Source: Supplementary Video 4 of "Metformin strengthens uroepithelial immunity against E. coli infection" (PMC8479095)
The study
The authors treat cultured human uroepithelial cells with metformin and test how it affects their defences against uropathogenic E. coli, including whether the ion channel TRPA1 is involved.

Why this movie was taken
It is one of four calcium recordings in which cells receive metformin, the TRPA1 activator AITC, or AITC after a pretreatment. Here TERT-NHUC cells (telomerase-immortalised human uroepithelial cells) were pretreated for 1 h with the TRPA1 inhibitor A-967079 (A96, 20 µM), then given AITC and later the calcium ionophore ionomycin ("Iono", 1 µM) during filming; the printed labels name the drugs present. Green is the calcium indicator dye Fluo-4 AM, brighter when intracellular calcium rises. Single panel, confocal, 63x oil objective, one frame every 1.56 s; the printed clock runs from 0 to 458.64 s. Playback 20 frames per second. No scale bar is visible in the first and last frames.

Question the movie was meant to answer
How does intracellular calcium in A96-pretreated cells behave when AITC, and then ionomycin, is added?

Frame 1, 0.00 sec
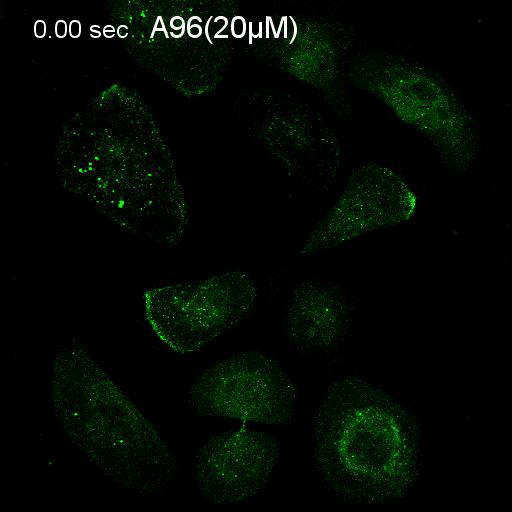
These urothelial cells are at rest, holding cytosolic calcium low before any agonist arrives. In cells generally, calcium pumps in the plasma membrane and endoplasmic reticulum keep cytosolic calcium near 100 nM, roughly ten-thousandfold below the level outside, so even a brief channel opening produces a large signal. TRPA1 is one such channel: AITC covalently modifies cysteines on its cytosolic side and opens it, admitting calcium and other cations. A96 should hold that gate shut, so the experiment asks whether AITC can still raise calcium. Ionomycin, which carries calcium across membranes without needing TRPA1, then tests whether the dye and the calcium gradient were able to report a rise.

The twelve cells, sparse and mostly separate, two of them cut by the upper edge of the field, show only dim Fluo-4 fluorescence, as expected at rest under A96. Differences between them probably reflect dye loading and thickness as much as calcium, since Fluo-4 is not ratiometric. Bright puncta in some cells, and the ring around one nucleus, probably mark dye trapped in vesicles or other organelles. Two cells have a bright margin, perhaps a ruffled or thickened edge rather than local calcium entry. Two rounded neighbours share a thin bridge, probably daughters finishing cytokinesis, which suggests the culture is proliferating.

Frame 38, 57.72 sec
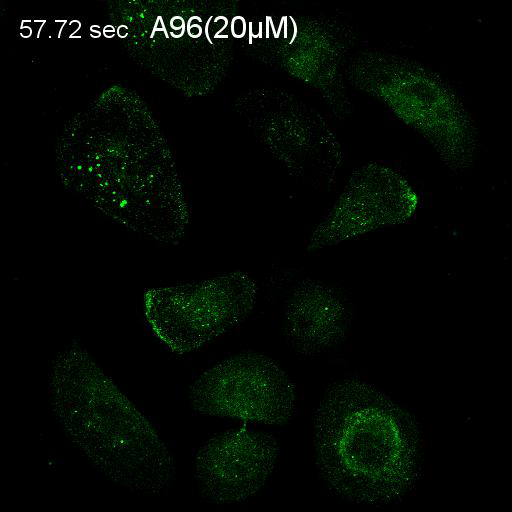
The cells hold cytosolic calcium steady through this first minute under A96 alone: Fluo-4 stays dim in every cell, with no transient, oscillation or wave passing between neighbours. Pumps and leaks are therefore probably in balance, giving a baseline against which AITC can be judged. It does not yet show that A96 blocks TRPA1, because nothing has been added to open the channel.

The cells are nonetheless active. The tapered cell draws in its pointed tail by about 7% of the cell's length while its opposite, bright margin stays almost in place, so it is shortening from the rear more than crawling. Myosin contraction with release of rear adhesions is the probable cause, and a margin that stays bright for a minute looks more like a ruffled or thickened edge than local calcium entry. The bright puncta in the large neighbouring cell shift slightly but remain discrete, as expected for dye-filled vesicles. The thin bridge between the presumed daughters remains intact.

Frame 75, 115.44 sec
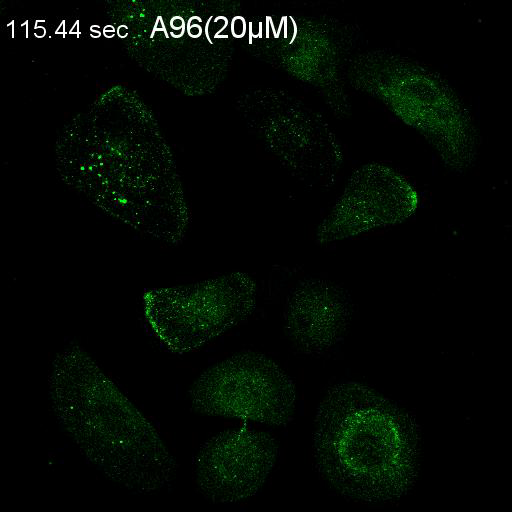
The cells still hold cytosolic calcium low after nearly two minutes under A96 alone. Fluo-4 stays dim in every cell, and no rise lasts or spreads. The signal has sunk by about 4% since the start, in most cells together, so slow bleaching, dye loss or a small focus drift is at work; this would slightly hide a weak response but not a strong one. AITC has not been added, so this remains baseline and does not yet test the block.

The tapered cell keeps pulling in its tail, having now withdrawn about 40% of what will fit a fully rounded outline, while its bright front stays almost in place. Rear adhesions are probably releasing while myosin contracts. In other migrating cells, local calcium can drive such retraction, but no rise is visible at this tail. The bright margins of this cell and the angular-ended cell persist, which fits a stable thickened or ruffled edge better than a brief calcium pulse. The puncta only jostle locally, and the bridge between the presumed daughters holds.

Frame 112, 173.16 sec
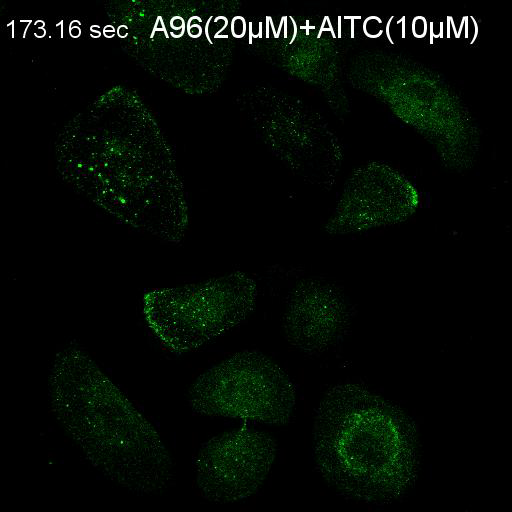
The cells keep cytosolic calcium at its resting level even though AITC is now in the bath. The label adds it at 154 s, so they have had about 19 s of exposure, yet Fluo-4 stays as dim as before in every cell, with no wave, transient or patch of entry at the edges. This is what A96 should produce: AITC may still reach and modify TRPA1's cysteines, but the occupied inhibitor site probably keeps the pore shut.

The silence is not yet proof of block. AITC at 10 µM must mix, enter the cells and react, so a response could still be developing, and cells with little TRPA1 would look the same. Only the AITC recording without A96 can separate these, and ionomycin has yet to show that the dye can respond.

The tapered cell goes on drawing in its tail at much the same slow pace as before AITC, so the drug has not visibly disturbed its contractility.

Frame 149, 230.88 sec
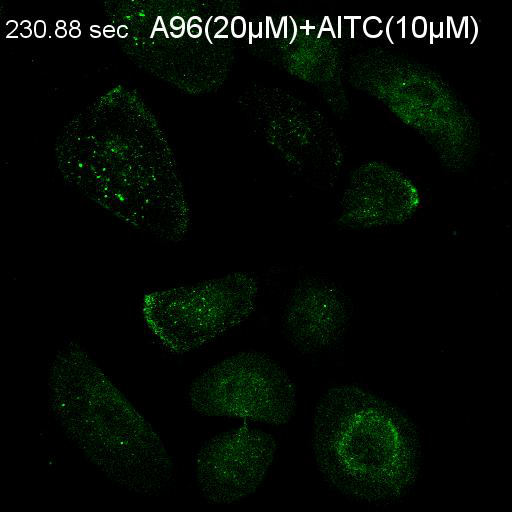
The cells show at most a faint, passing response to 10 µM AITC. From about 182 s, some 28 s after the label, Fluo-4 rises by roughly 2 to 6% in most cells, stays up for about 20 s and has returned by about 215 s. The rise is only a few per cent but clearly exceeds the earlier baseline fluctuation; the tapered cell does not share it. A little calcium may have entered through TRPA1 that escaped A96, or reached the cytosol by another route, and then been pumped out. A slight focus disturbance could look similar, so this is not firm evidence of channel opening. There is no large or lasting rise, so strong block by A96 remains likely, with low TRPA1 expression or too modest a dose as alternatives. Ionomycin has yet to show that the dye can respond.

The tapered cell has now drawn in most of its tail and become rounder, while its bright front stays nearly fixed. It shows no calcium rise as it does so, so contraction at resting calcium, perhaps driven by Rho kinase, is plausible. The bridge between the presumed daughters remains intact.

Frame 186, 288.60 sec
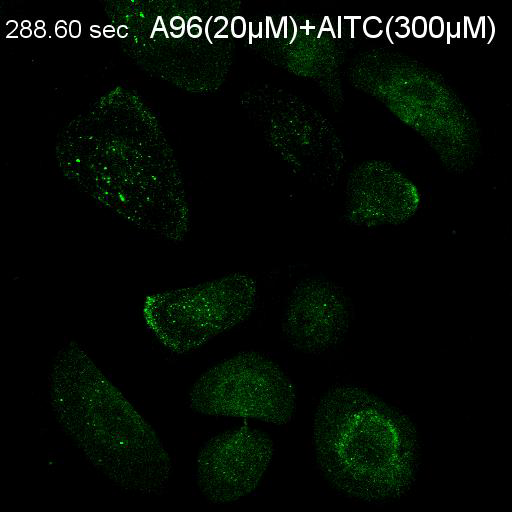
The cells begin to respond as the AITC dose rises thirtyfold. The label changes to 300 µM at 271 s; from about 284 s Fluo-4 climbs in the long cell and both daughters, then in the egg-shaped, angular-ended and middle rounded cells, reaching 10 to 18% above its previous level in these by now, with smaller gains in the cells farther up. The rise is diffuse, filling the cell body rather than starting at the margins, and it runs across separated cells from one side of the field to the other, as expected if the drug is spreading through the bath.

Some calcium is therefore probably reaching the cytosol despite A96. A small fraction of TRPA1 may still open; structural work places the A96 site in the pore region, away from the cysteines AITC modifies, so extra AITC need not displace it. Store release or another AITC target is the main alternative. The staggered onset and unchanged empty background argue against a change of illumination. Ionomycin has yet to show how large a rise the dye can report.

The tapered cell has drawn in nearly all its tail, at about half its earlier pace, leaving a blunt rear while its bright front holds. Most of that shortening came before this rise.

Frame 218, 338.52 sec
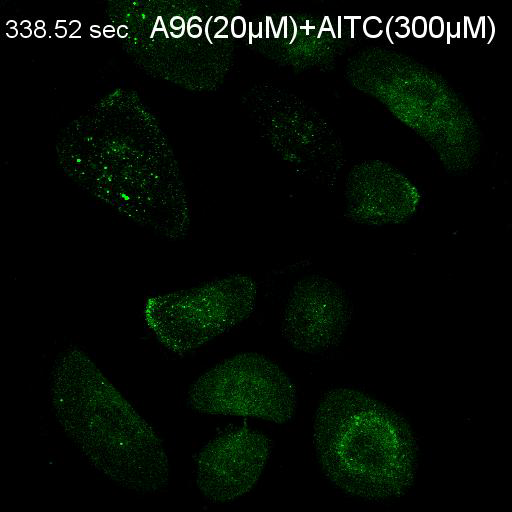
The cells settle at a slightly raised calcium level after about a minute in 300 µM AITC. The climb was complete by about 300 s, some 30 s after the label, leaving most cells roughly 20 to 30% brighter than before, and they largely keep this gain; the angular and oval cells have slipped back. The rise is real but small. In trigeminal neurons A96 greatly reduced, without abolishing, the calcium signal to a high AITC dose (PMC9865456), so strong but incomplete TRPA1 block would fit. Calcium release from stores or an effect of AITC on another protein would also fit, and low TRPA1 expression could explain the small size. Ionomycin must still show how much the dye can report.

The surface also changes. From about 310 to 318 s a first small bleb swells from the lower daughter beside the bridge, and more follow along its margin, so membrane is probably coming off the cortex there. The scalloped cell at the upper edge, nearly still before 300 µM, pulls in its tapering process between about 300 and 335 s. Both begin after the calcium rise and may be effects of AITC or of that calcium, though timing alone cannot prove it. The tapered cell has nearly stopped shortening, and the daughters keep their bridge.

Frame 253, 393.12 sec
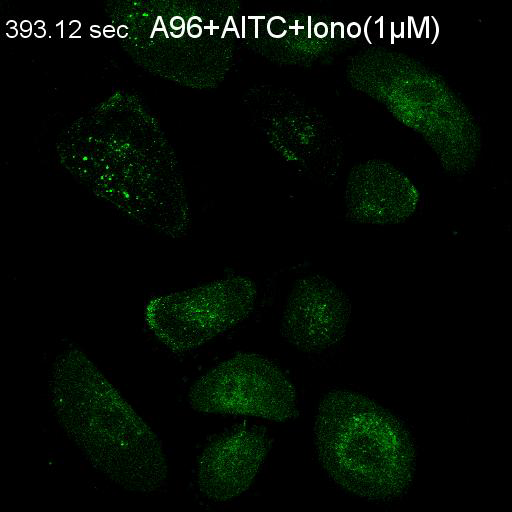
The cells finish nearly two minutes in 300 µM AITC with the small calcium rise still in place. Fluo-4 in most cells remains about 10 to 40% above its level before this dose, creeping up in the middle rounded cell, the curved cell and the half-moon daughter, while the angular, oval and scalloped cells are not above theirs. A lasting plateau suggests a weak continuing leak or altered calcium handling rather than one brief release. Incomplete TRPA1 block and a TRPA1-independent AITC effect both remain possible. The label adds ionomycin at 388 s, about 5 s ago, and no cell has yet jumped, so the ionophore is probably still mixing and inserting into membranes.

Blebs multiply around the angular-ended cell and both daughters, most clearly from about 350 s, as small dim knobs just outside the cell body. AITC or the modest calcium rise may be weakening the attachment of membrane to cortex; ionomycin cannot be the cause, since it had not been added. Dye distribution inside cells shifts too: the ring around one nucleus becomes broader and more granular, and puncta gather more brightly around the oval cell's nucleus, so organelles are probably taking up calcium or moving into the optical plane. The daughters' bridge looks faint but still visible.

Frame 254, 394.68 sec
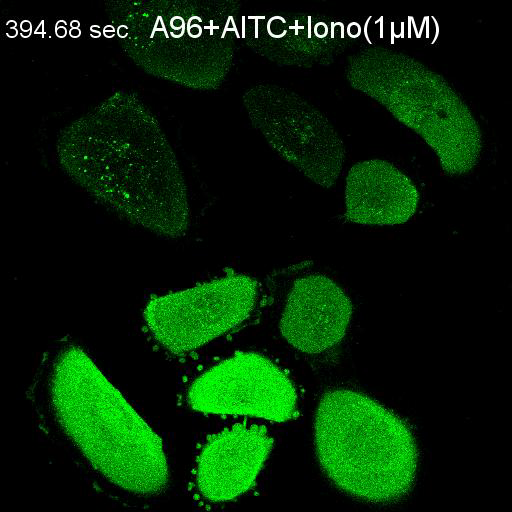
Ionomycin is now flooding the cells with calcium, about 6 s after its label appeared. Within one 1.56 s frame, Fluo-4 jumps about three- to sixfold in the six lower cells: the long and egg-shaped cells, both daughters, the angular-ended cell and the rounded cell beside it. The formerly tapered cell triples, the large top-edge cell more than doubles from a very dim start, and the others rise less. The lower cells lead, as they did with 300 µM AITC, which suggests that added drug reaches that side of the field first, though dye loading could contribute. Ionomycin probably releases ER stores and carries calcium in from outside, faster than pumps can clear it. The signal spreads through cytosol and nucleus, swamping organelle detail, while puncta in the angular cell barely change, supporting trapped dye.

This jump dwarfs the 20 to 30% rise in AITC, so the dye had ample room to report a large TRPA1 response and did not. That favours strong A96 block but does not prove TRPA1 is present.

The small round blebs already present around several cells now stand out as dye inside them brightens, and so does the daughters' bridge.

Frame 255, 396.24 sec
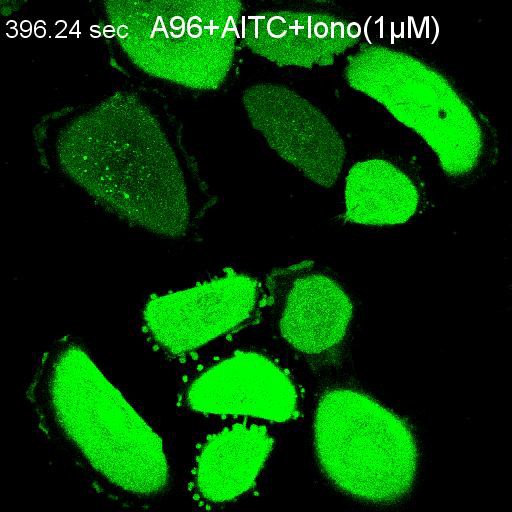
Ionomycin's calcium load now reaches the upper cells. Within 1.56 s, Fluo-4 jumps in the large top-edge cell, the curved cell and the compact, formerly tapered cell below it, while the angular and oval cells rise only to a much lower level. Because those two lag behind cells farther up, one-sided arrival cannot explain the order alone; dye loading, ionophore uptake and pumping or buffering probably differ between cells. The brightest cells are near display saturation, so any further rise there is hidden.

In the curved cell, the presumed nucleus turns from slightly dimmer than the cytosol to brighter, as expected if calcium passes through nuclear pores, although Fluo-4 often reads brighter in nuclei. Its round dark spot persists, probably a dye-excluding vacuole.

Cell outlines barely change, so no contraction accompanies the surge yet. Brighter dye reveals thin peripheral folds around the angular cell, and fine strands at the corner of the compact cell, where its tail withdrew; these are probably retraction fibres left by that tail. With these cells responding too, dye failure is an even weaker explanation for their small response to AITC.

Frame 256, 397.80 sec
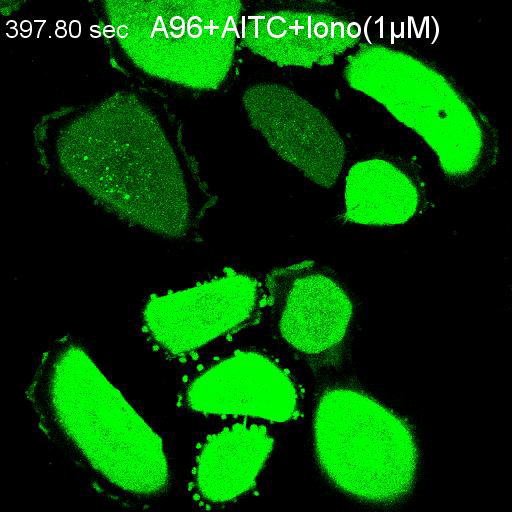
The ionomycin-driven rise is slowing in the brightest cells but continues in others. After the two preceding jumps, Fluo-4 gains only a few per cent in the cells near display saturation, and more in the large top-edge cell, the scalloped cell beside it and the middle rounded cell; the formerly tapered cell is now uniformly bright, its old bright front no longer distinguishable. Calcium entry and store release probably still exceed pumping, but display saturation hides whether the brightest cells have reached a true plateau.

The angular and oval cells remain much dimmer but are still climbing, the angular cell by about a quarter and the oval cell by about a tenth in this one frame. The oval cell stays dim beside the bright formerly tapered cell, so calcium is not visibly passing between them; each cell seems to set its own response. Low dye loading, slower ionophore uptake or stronger calcium clearance could explain this. Their weak response to AITC is therefore less well controlled than that of the strong responders.

Outlines, blebs and the daughters' bridge hold steady, so the calcium load has not yet visibly triggered contraction or new blebbing.

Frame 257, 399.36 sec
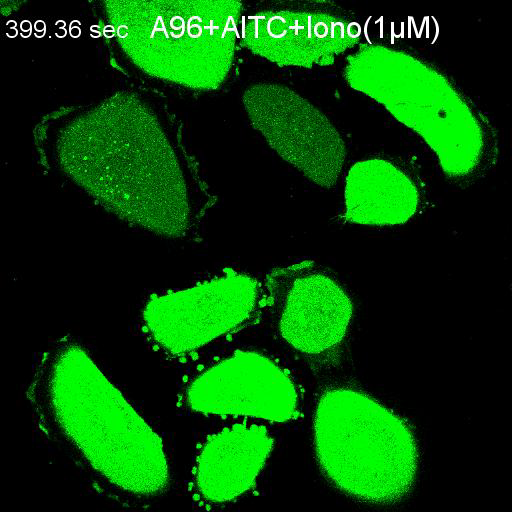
The slow responders are still taking up calcium while the early ones have nearly levelled off on this display. Over this one frame the angular cell gains about 14% and the oval cell about 5%, evenly across the whole cell, and the middle rounded cell also continues to brighten. The angular cell's low signal therefore looks like a slower rise rather than a finished response. Slower ionophore loading or stronger clearance could explain this better than low dye alone, since sparse dye should lower the signal without delaying it. In the angular cell the puncta stay put and stand out less as the cytosol brightens around them, again as expected for trapped dye.

The curved and formerly tapered cells gain only slightly and are near display saturation. The blebbed, angular-ended cell and the long lower cell become smoother and slightly brighter, so they show no sign of calcium clearance. Outlines, blebs and the daughters' bridge are unchanged, so several seconds of high calcium have not yet visibly contracted the cells.

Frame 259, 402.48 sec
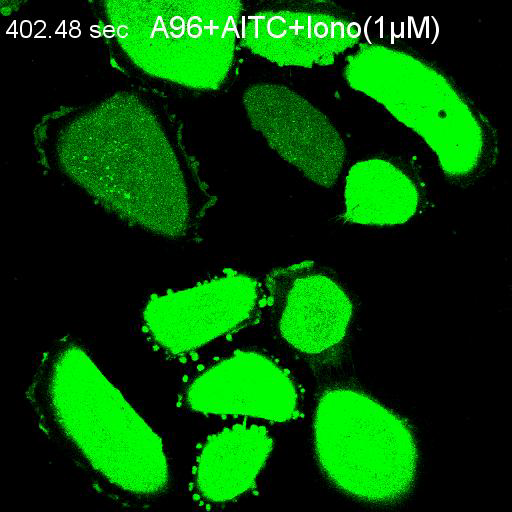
The strong responders are holding their ionomycin-driven calcium load, while the slower cells are still gaining. The bright cells change little over these 3 s and grow slightly smoother, with entry and store release now probably close to balance with pumping and buffering; display saturation hides small changes in the curved and formerly tapered cells.

The angular cell climbs by about a further tenth and the oval cell by about 6%, yet both remain far dimmer than most neighbours. The angular cell's steady climb fits slow ionophore loading or strong clearance that is gradually overcome. The oval cell is slowing towards a low level, so sparse dye may contribute there. A single-wavelength dye cannot separate these.

Cell outlines, blebs and the daughters' bridge persist, so the sustained calcium has still not visibly driven contraction, new blebbing or dye leakage from ruptured membranes.

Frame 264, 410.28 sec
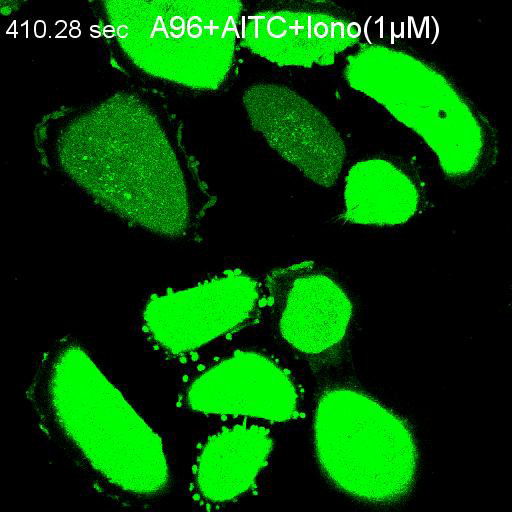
The strong responders are still holding their calcium load, about 22 s after the ionomycin label appeared, and the field as a whole is at its brightest. Their Fluo-4 signal stays high with no sign of clearance, although near-saturation hides small changes. The angular cell is still slowly gaining.

The new change is inside the oval cell, where a cluster of fine puncta appears within a few seconds and persists while the surrounding cytosol stays comparatively dim. Mitochondria or vesicles holding trapped dye may be taking up calcium, since mitochondria in other cells buffer large cytosolic loads and ionomycin also acts on organelle membranes. The angular cell shows no such new cluster yet. Organelles moving into the optical plane could look the same, and no organelle marker separates these options.

The blebbed, angular-ended cell's surface knobs look rounder, and a bleb stands out beneath the half-moon-shaped daughter. Calcium-driven loosening of cortex from membrane is possible, but a slight focus change could link these sharper blebs with the puncta. Cell bodies do not visibly contract, and the daughters' bridge persists.

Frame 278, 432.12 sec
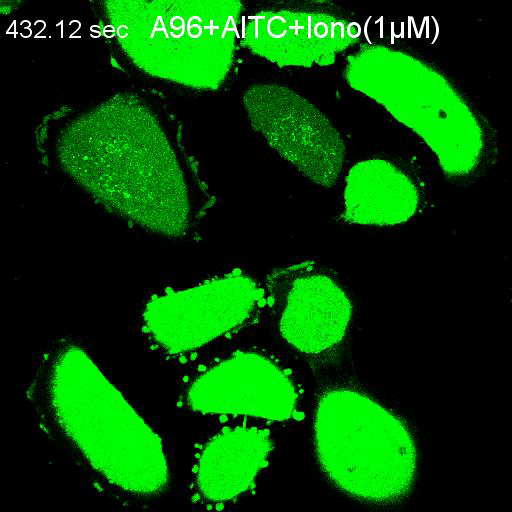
Sustained calcium is now probably remodelling the cell surface and interior, about 44 s after the ionomycin label appeared. Blebs on both daughters become larger and rounder without a clear fall in number. At one corner of the half-moon daughter, two small blebs give way by about 417 s to a single bigger one, which persists; on the lower daughter one bleb at the free end swells from a speck to a broad sphere. High calcium can activate calpain and phospholipase C, loosening membrane from actin cortex, so small blebs may swell or merge. Growth of individual blebs beside unchanged neighbours makes focus drift alone a weak explanation.

The oval cell, and more weakly the angular cell, build up bright puncta, some ring-like, as their cytosol stays comparatively dim. Swollen mitochondria or vesicles containing dye are plausible, but there is no organelle marker. Small dark spots also emerge and persist in the large egg-shaped cell, probably dye-excluding vacuoles.

The strong responders remain bright, with field signal less than 2% below its peak, though saturation hides small declines. Their bodies nearly keep their size, and nothing suggests massive dye leakage, so their membranes probably remain largely intact.

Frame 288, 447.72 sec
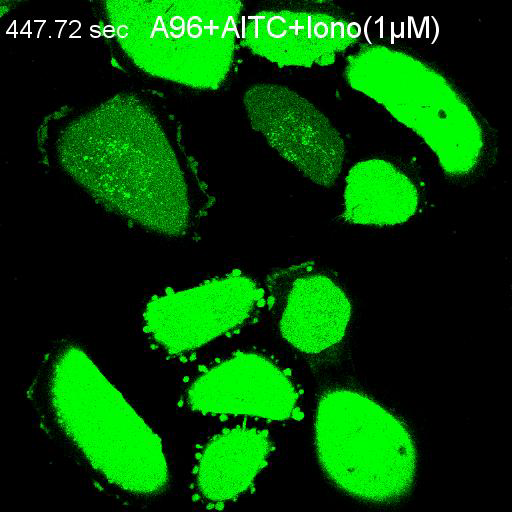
Fluo-4 is now falling modestly from its ionomycin peak, about 59 s after the label appeared. The field is about 4% below its brightest, a decline that has gathered since about 425 s. The middle rounded cell turns gradually grainier, and so, more weakly, do the angular-ended cell and the lower daughter. The thin sheet beside the rounded cell has lost about a quarter of its signal and the folds around the angular cell about 15%; because they sit below display saturation they can show a decline that the thick, saturated bodies hide. Plasma-membrane pumps may be starting to outpace entry as stores empty, but dye export, bleaching or slight defocus would look similar. Calcium remains far above rest in the strong responders.

The oval and angular cells' cytosol dims slightly while their puncta persist and look coarser. That contrast fits dye held in organelles, perhaps swollen mitochondria or vesicles.

Most blebs, including the large one on the half-moon daughter, persist with little further growth, although a new one is budding from the lower daughter's flank. The daughters' bridge holds, and no cell body collapses or empties, which argues against widespread membrane rupture.

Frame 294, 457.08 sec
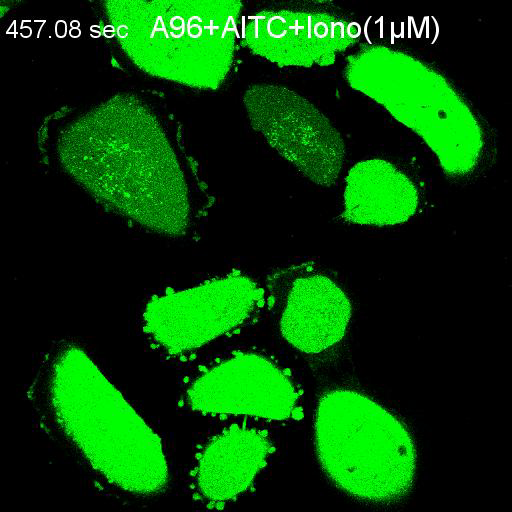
The strong responders still hold a calcium load far above rest, about 69 s after the ionomycin label appeared, but the slow fall continues. Field signal is now about 6% below its peak, the middle rounded cell, the angular-ended cell and the lower daughter grow grainier, and the thin folds around the angular cell lose nearly a tenth more in 9 s. The fading is faster than the few per cent lost in the first two minutes, so it is more than that baseline drift. Ionomycin probably keeps calcium leaking in nearly as fast as pumps remove it; faster bleaching of the calcium-bound dye or dye loss could also explain the decline. It is nowhere near a recovery.

The oval and angular cells keep their puncta against dim cytosol. The lower daughter's new bleb swells while most other blebs and the daughters' bridge persist, so surface remodelling is slow but not over, and membranes remain largely intact.

As the recording ends, A96-pretreated cells have shown a small sustained rise in 300 µM AITC and a very large one in ionomycin. This fits strong but perhaps incomplete TRPA1 block, although this movie alone cannot show how much AITC would have opened the channel without A96.

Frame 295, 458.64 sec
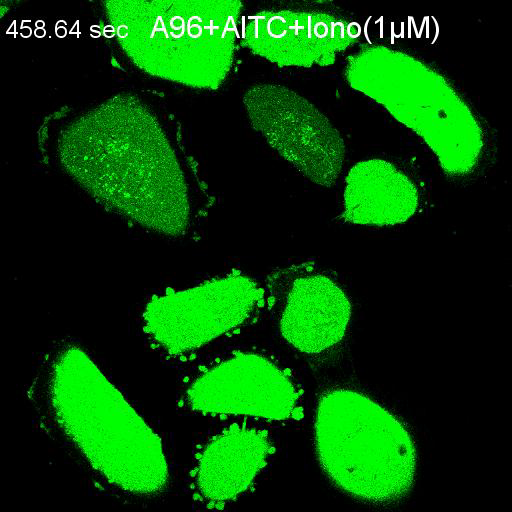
The cells end the recording still loaded with calcium, with no visible net change over this last 1.56 s. The strong responders stay near display saturation, and the middle rounded cell looks much as it did one frame earlier. The slow decline of the past half minute is too gradual to see in one frame, so ionomycin-driven entry is probably still almost balancing the pumps, about 70 s after its label appeared, and no cell has begun a clear return to rest.

The puncta in the oval and angular cells keep their general locations, though individual specks differ slightly between frames. That is within scan noise, small organelle movements or a slight focus change, so it does not show new calcium uptake. The oval and angular cells remain the weakest controls because their cytosolic response stayed low.

Blebs and the daughters' bridge persist, and no cell empties of dye. The recording therefore stops before it can show whether these cells would recover or die from the load.

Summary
Resting urothelial cells keep cytosolic calcium low by balancing leaks with pumps. TRPA1, if present and opened by AITC, would tip that balance; A96 should prevent this. From 0 s the cells held a dim Fluo-4 baseline that sank about 5% in 150 s. After 10 µM AITC (label at 154 s) most cells rose only 2–6%, from about 182 to 215 s. After 300 µM (271 s) a small diffuse rise began at about 284 s in the lower cells and by 292 s in the upper ones, levelling off near +20% by 300 s and lasting in most cells. Blebs then appeared from about 310–318 s. One tapered cell drew in its tail, about 95% of it before or as this rise began.

Ionomycin, labelled at 388 s, bypassed the channel. Calcium jumped at 394.68 s in the six lower cells and at 396.24 s in most upper cells, probably through both store release and entry. The angular and oval cells rose far less and more slowly. By 410.28 s most cells were near display saturation. Blebs on the daughters then enlarged and puncta accumulated in the weak responders. Fluo-4 faded by about 6% from its peak but stayed far above rest at 458.64 s, with cell bodies intact.

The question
In A96-pretreated cells, calcium hardly responds to 10 µM AITC, rises slightly and lastingly with 300 µM, then rises steeply and stays high with ionomycin. Compare 262 s with 300 and 338.52 s for the small rise, and 393.12 with 394.68 and 396.24 s for the large one. The AITC rise is at most about 2% of the ionomycin step, since saturation truncates the latter. The angular and oval cells are weaker controls.

Mechanism is only partly addressed. Ionomycin excludes dye failure in strong responders. In the paper's companion recording without A96, 300 µM AITC raised field Fluo-4 by about 66%, roughly a quarter of its ionomycin step and largely in perinuclear puncta, so A96 probably does suppress the response. Dye loading and cells differ between recordings, and one field of each is not a statistical test. The residual rise may be incomplete block, as A96 strongly reduces but does not abolish responses to high AITC in trigeminal neurons (PMC9865456), or a TRPA1-independent effect.

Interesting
1. Calcium rises a little under A96 in 300 µM AITC (284–300 s, then sustained). The rise is clear and moves across the field; its source is uncertain. Calcium-free medium, store depletion and TRPA1 knockout would separate residual channel opening from store release or other targets.

2. Blebs arise in 300 µM AITC before ionomycin (from about 310–318 s, many by 350 s), and those on the daughters enlarge under sustained calcium, with two giving way to one at the half-moon daughter's corner by about 417 s. The order is clear. The metformin recording, which lacks AITC, shows few such blebs after ionomycin, which fits an AITC effect. A membrane label, vehicle alone, AITC without ionomycin and calpain inhibition would test the cause.

3. The angular and oval cells respond weakly to ionomycin, then show bright puncta, first in the oval cell (410.28–458.64 s). Organelles may be taking up calcium, or trapped dye may stand out in poorly loaded cytosol. A ratiometric dye with mitochondrial and lysosomal markers would separate these.

4. The tapered cell draws in most of its tail without a visible calcium rise (0–284 s). Contraction at resting calcium, perhaps through Rho kinase, is plausible; the retraction is certain, the mechanism a guess. Rho kinase inhibition, BAPTA and a membrane-targeted calcium sensor would test it.

